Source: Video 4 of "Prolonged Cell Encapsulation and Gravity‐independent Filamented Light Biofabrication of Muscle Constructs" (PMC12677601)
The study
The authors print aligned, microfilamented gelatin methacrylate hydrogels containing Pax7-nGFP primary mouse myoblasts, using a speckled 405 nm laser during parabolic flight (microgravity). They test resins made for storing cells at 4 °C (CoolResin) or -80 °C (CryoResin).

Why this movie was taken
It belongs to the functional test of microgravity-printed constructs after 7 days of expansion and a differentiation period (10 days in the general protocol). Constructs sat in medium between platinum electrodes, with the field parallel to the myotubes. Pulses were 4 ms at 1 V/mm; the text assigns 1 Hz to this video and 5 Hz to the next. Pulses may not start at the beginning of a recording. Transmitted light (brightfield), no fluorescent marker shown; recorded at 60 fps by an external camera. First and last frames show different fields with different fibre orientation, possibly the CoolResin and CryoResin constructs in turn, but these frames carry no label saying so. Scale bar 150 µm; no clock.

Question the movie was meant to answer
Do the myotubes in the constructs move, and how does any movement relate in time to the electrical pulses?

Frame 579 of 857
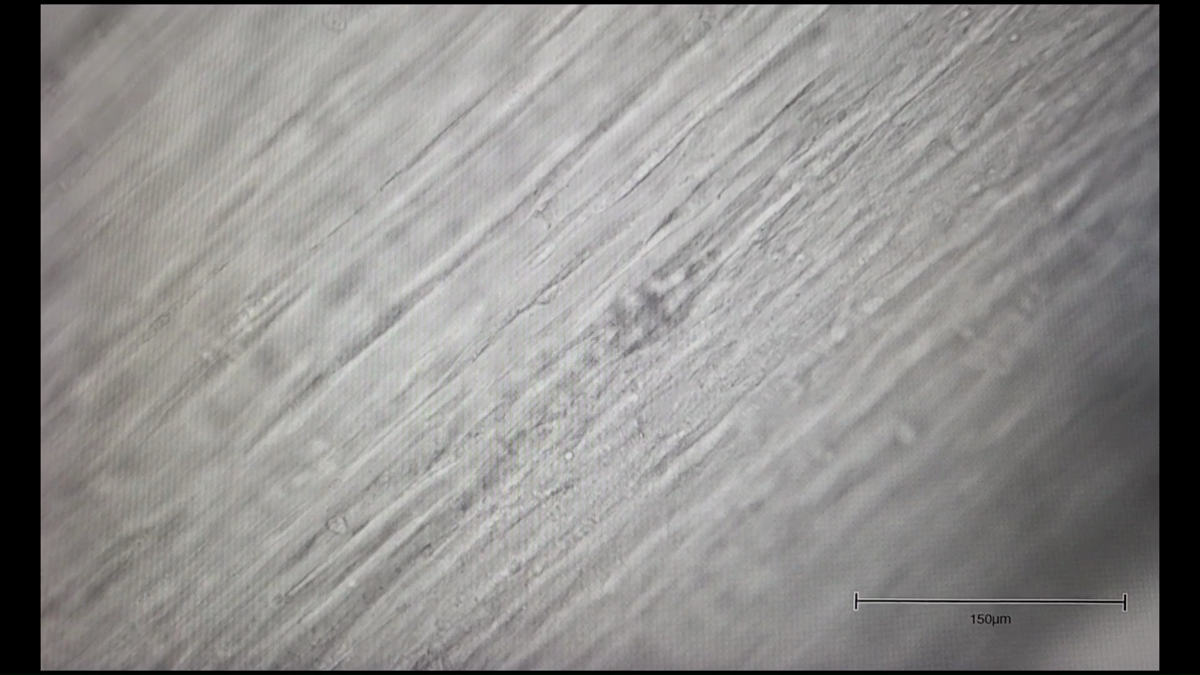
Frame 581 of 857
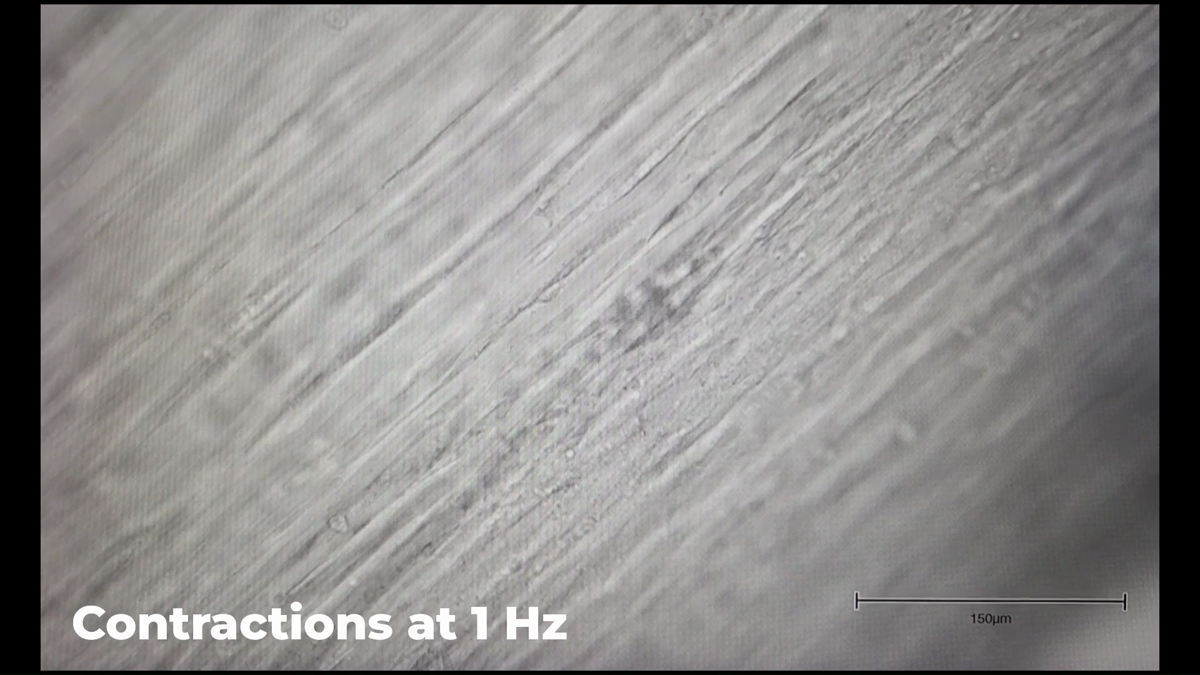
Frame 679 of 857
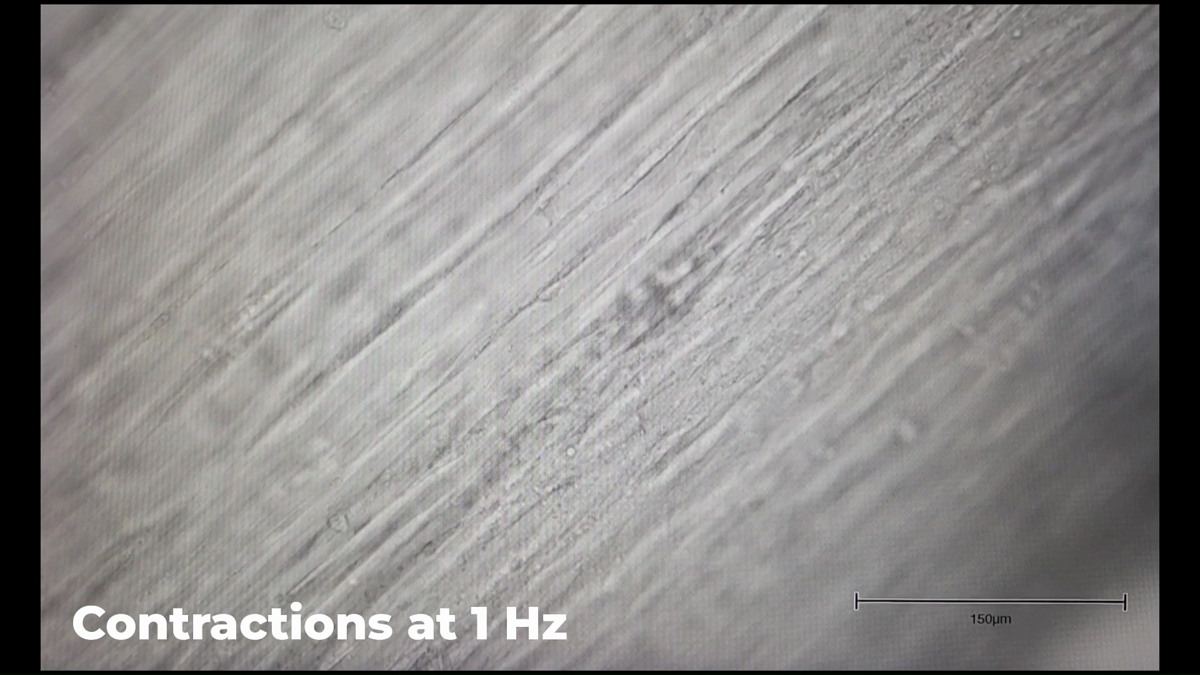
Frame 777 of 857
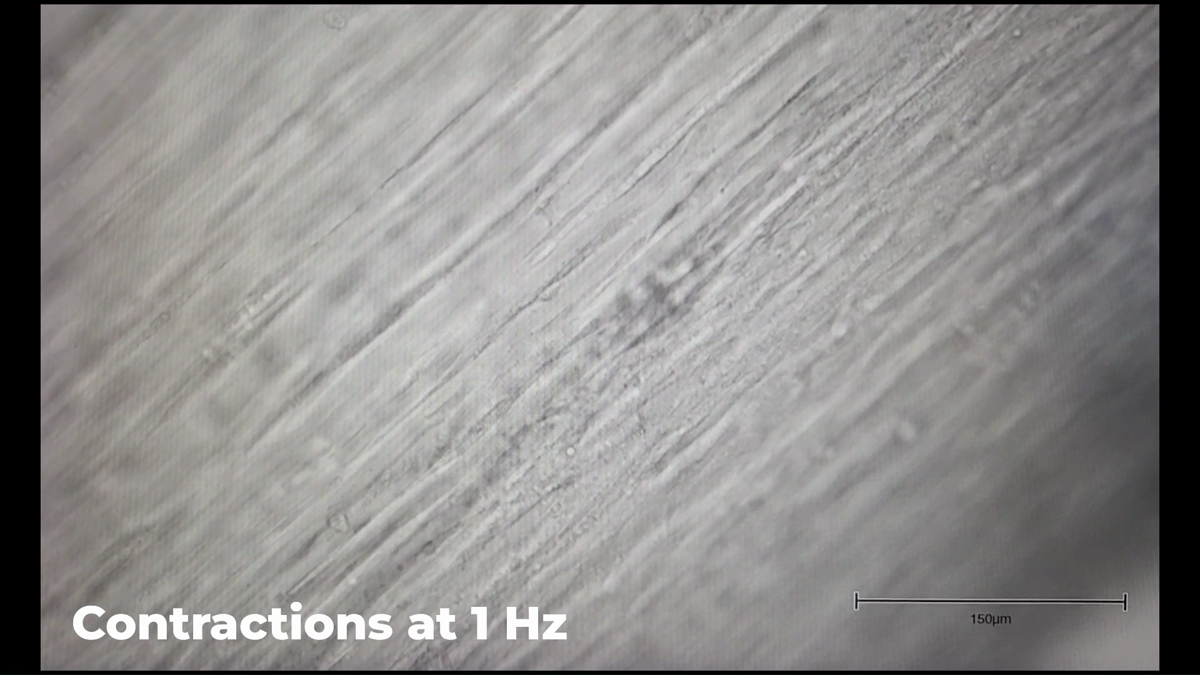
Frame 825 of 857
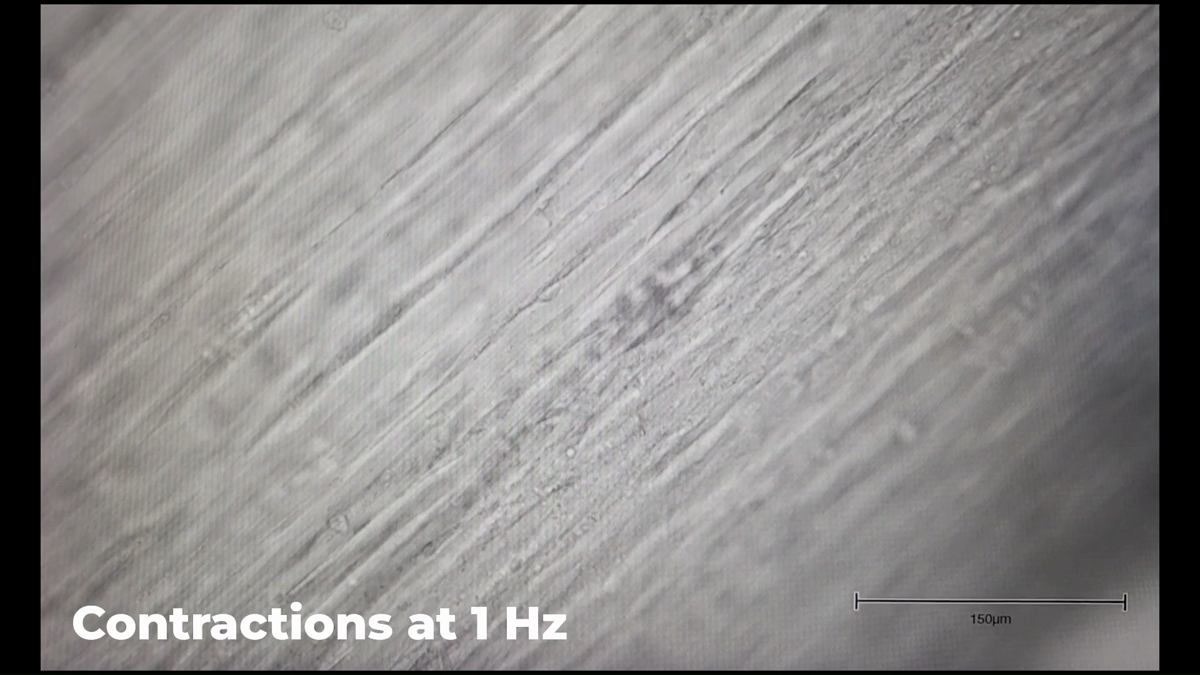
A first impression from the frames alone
Twitch strain is confined to a few strands, with compression ahead of the mottled cluster and stretch behind it. Seen: the cluster moves about 6 µm along the fibre axis at each of nine twitches, while flank strands in the same dense, aligned sheet move only 1-2 µm. In the first twitch, displacement falls to about 1 µm some 200 µm ahead of the cluster, a local compression of roughly 2%. Inference: only a subset of aligned cells may be excitable or contractile, or there may be a local imbalance between a strong and a weak segment. If so, visible alignment does not predict function. Weakly moving strands could also be active but balanced or anchored at both ends, because displacement is not force.

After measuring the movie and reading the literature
One muscle strand pulls unevenly along its length
In one view of a bioprinted muscle paced once a second, a narrow bundle of cells moved several times further than its aligned neighbours in all nine twitches, because it shortened on one side of a dark cluster and stretched on the other; the cause was not tested.

What cannot be shown comes first: no calcium, force, depth series or sarcomere staining exists for this field, so why the bundle behaves as it does is untested. Everything below concerns one bundle in one construct.

In that field one thin bundle moves much further than its aligned neighbours in nine of nine twitches. The scale bar stays still. The mottled cluster slides 6-7 um along the fibres, the bundle beside it 3.5-4 um, and the flanks 1-1.6 um. Ahead of the cluster the bundle shortens by 1.6-2.1 % and behind it stretches by 1.6-1.8 %, nine of nine each. Over a common range lying mostly on the shortening side it also thickens by 0.4-1.0 %, nine of nine, against a null within 0.11 %. Real shortening should thicken a strand; a mere change of magnification would not. Fine and coarse texture agree.

The first reading needs two corrections. Displacement 200 um ahead is 2-2.4 um rather than 1 um. And strain is concentrated in the bundle, not strictly confined to it: the lower-right flank shortens by 0.30-0.54 % and the upper-left by 0.11-0.56 %. The upper-left value is insecure, because that flank also narrows across the fibres in nine of nine, as magnification or out-of-plane motion would give. I withdraw a firm claim of field-wide contraction.

Over the whole visible core, shortening and stretch nearly cancel, leaving 0.33-0.48 %. The large displacement is thus mostly an internal tug-of-war; a strong lower-left and weak upper-right segment is the inference. The steep fall behind the cluster means a sliding body or depth step may add to the peak. Without the cluster zone 0.8-1.3 % and 0.5-1.0 % remain.

Whether the flanks are inactive is undecided. The upper-left flank has largely relaxed while the core still holds about half its displacement, nine of nine, but out-of-plane tension could cause that.

The pattern appears in one of three measurable fields. The other CryoResin field moved almost evenly, CoolResin at 1 Hz was patchy in the single twitch measured, and CoolResin at 5 Hz could not be tracked reliably.

The paper gives one displacement trace per formulation from one representative construct each and no map (Fig 7C); the supplement legends list no contraction data. Uneven contraction along a myotube (PMC10427763) and passive stretch beside shortening sarcomeres (PMC4726327) are known. New is only a measured case in a printed sheet, with a caution for single-point displacement traces.

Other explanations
1) Only a subset of cells is excitable and the flanks are dragged passively (about 35 %, can coexist with the best explanation). For: flank motion is small and same-directed; upper-left flank strain may be partly optical. Against: upper-left flank is at about 0-30 % of peak 133 ms after it, core at about 43-60 %, 9 of 9; out-of-plane tension could do that too. Untested: calcium. 2) Flanks active but anchored or balanced (about 25 %): for, lower-right shortening 0.30-0.54 % in 9 of 9; against, passive coupling would also give it. Untested. 3) Focus, depth or magnification alone makes the bundle's pattern (about 10 %): for, steep trailing step, 9 % sharpness drop; against, opposite signs along one bundle, transverse thickening, residual strain without the cluster, texture agreement. For the upper-left flank's own small strain this rival stays open. 4) Screen-grid locking or camera motion (under 3 %): bar fixed, blur-independent, flat null. 5) Propagating activation: not testable, rise falls within one kept-frame interval.

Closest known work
Nearest: PMC10427763 (opened, passages): PIV on light-driven mouse myotubes; its Methods say contraction is heterogeneous along the muscle cell, hence nuclei as reference points. Same: uneven motion along one myotube. Left as new: opposed strain with thickening, repeated in 9 twitches, in one bundle of a printed 3D sheet. PMC4726327 (opened, passages): in pulsed C2C12 myotubes sarcomeres shorten while lesions stretch passively; same principle at micrometre scale, 2D. PMC3534077 (opened, passages): about 80 % of C2C12 myotubes contract at 1 Hz, so non-responders are known. PMC12510276 (opened, passages): same printing family and cells, contraction displacement about 3 %, calcium, points tracked by Lucas-Kanade; no strain map in passages read. PMC6555731 (opened, passages): micromolded gelatin, no comparable map in passages read. PMC7235410, PMC4821266 (not opened, abstracts): sarcomere non-uniformity in mature muscle.

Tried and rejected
Rejected as sole cause: camera drift, screen-grid locking, blurred layer over a static one, chance, magnification change for the bundle. Not rejected: a magnification or out-of-plane share in the upper-left flank strain. Failed or dropped: automatic bar detection in a check (bar re-read); checks gave no block table; a check S5 CoolResin values out of range, repeated with a wider search in a check, still unusable. My earlier claim that all flanks share a secure net shortening is withdrawn for the upper-left flank. Searches for strain maps in printed myotubes found no match in titles and abstracts.

